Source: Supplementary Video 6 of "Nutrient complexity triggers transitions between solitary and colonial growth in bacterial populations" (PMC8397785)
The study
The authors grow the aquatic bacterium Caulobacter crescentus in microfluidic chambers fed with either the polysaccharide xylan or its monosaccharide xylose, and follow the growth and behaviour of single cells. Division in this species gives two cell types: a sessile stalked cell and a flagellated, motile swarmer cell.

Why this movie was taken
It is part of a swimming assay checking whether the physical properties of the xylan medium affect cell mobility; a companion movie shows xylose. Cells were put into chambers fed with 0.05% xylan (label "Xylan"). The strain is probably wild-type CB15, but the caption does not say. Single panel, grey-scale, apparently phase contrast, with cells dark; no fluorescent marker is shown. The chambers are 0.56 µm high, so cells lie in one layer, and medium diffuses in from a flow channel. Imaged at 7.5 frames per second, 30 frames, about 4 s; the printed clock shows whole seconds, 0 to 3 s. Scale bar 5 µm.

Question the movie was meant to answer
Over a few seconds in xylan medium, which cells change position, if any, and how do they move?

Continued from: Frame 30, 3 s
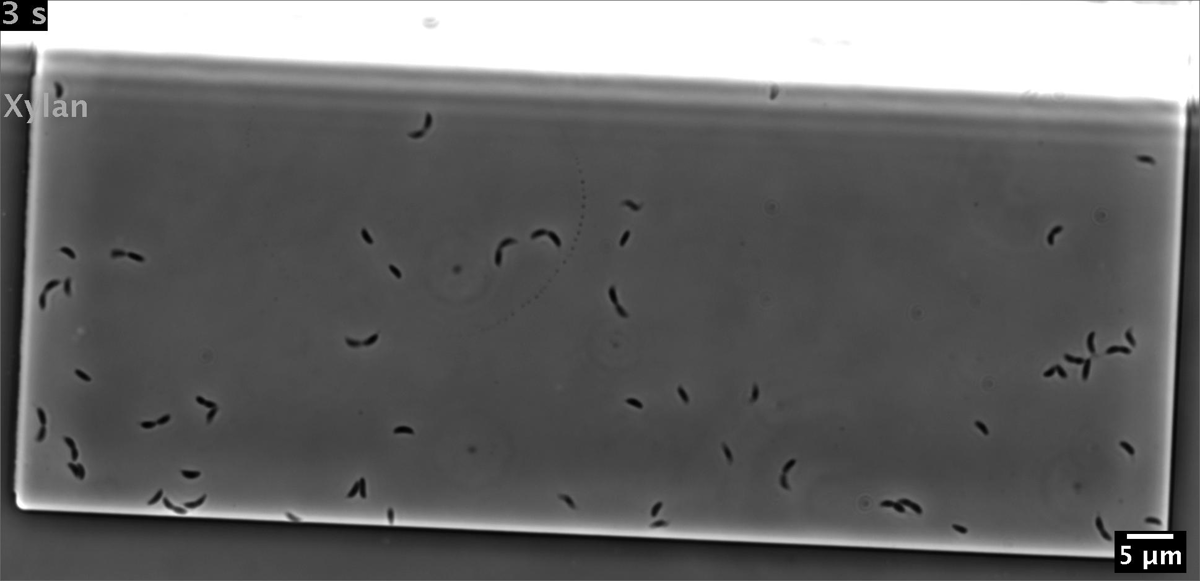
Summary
Caulobacter crescentus moves by rotating a polar flagellum. In this thin chamber, that thrust gives different motion depending on the cell. Single cells, probably swarmers, run straight, loop in circles 7–8 µm across, reverse along their own path and glide along walls, commonly at 20–40 µm/s; from about 1 s they enter from and leave into the feeding channel. Joined predivisional pairs mostly turn, several in tight circles about 4 µm wide or less. Some turn clockwise and others anticlockwise, and most keep their sense for seconds. A few stop turning and run straight, one for several pair-lengths at about 17 µm/s between about 0.8 and 2 s. Meanwhile about half of the cell bodies keep their places throughout. These include a side-wall cluster, most likely a rosette of stalked cells joined near their stalk tips, and many single cells that only pivot. Looser groups gain and lose members. A few probable stalks are faintly visible; flagella and holdfasts are not, so most cell types are inferred from behaviour.

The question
The movie clearly shows that many cells move in xylan medium: single cells run, curve, reverse and follow walls, while predivisional pairs circle and sometimes run. About half stay put: the 0, 1, 2 and 3 s frames show the same rosette and the same curved cell nearby, while the single cells around them change. Opposing runs near 3 s, beside still cells, exclude bulk flow as the main cause. The xylose companion movie shows similar behaviour: pairs turn in both senses, some cells pivot in place, and the few single-cell runs go at about 30 µm/s, within the range here. Xylan therefore causes no obvious slowing, but a few runs in one chamber each cannot exclude a modest effect.

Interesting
First, predivisional pairs circle without staying anchored, and neighbours can turn oppositely. Thrust from the swarmer-pole flagellum may be bent into circles by confinement, keeping cells local before division; switches between circling and running may be motor reversals. Because pairs circle in xylose too, the polymer is not needed for it. I am fairly sure of the rotation, less of its cause, since 7.5 frames per second can hide fast turns. In two pairs one half stays blurred, perhaps the swarmer half rolling on a softened septum, as seen elsewhere seconds before separation (PMC9568603). Faster imaging, labelled flagella, non-motile mutants and taller chambers would test these ideas.

Second, some still cells suddenly swim, while others pivot in place for seconds. Motor pauses, weak surface contact and holdfast tethering could each contribute. The starts are visible; the mechanism is uncertain. Holdfast and pilus mutants, with holdfast staining by labelled lectin, would separate these.

Third, walls redirect swimmers, which join and leave loose groups within fractions of a second, while the rosette lets them slip past. This could change who shares xylan breakdown products, but that is speculative. Longer tracking, alongside growth measurements in groups and alone, would test whether such brief meetings matter.

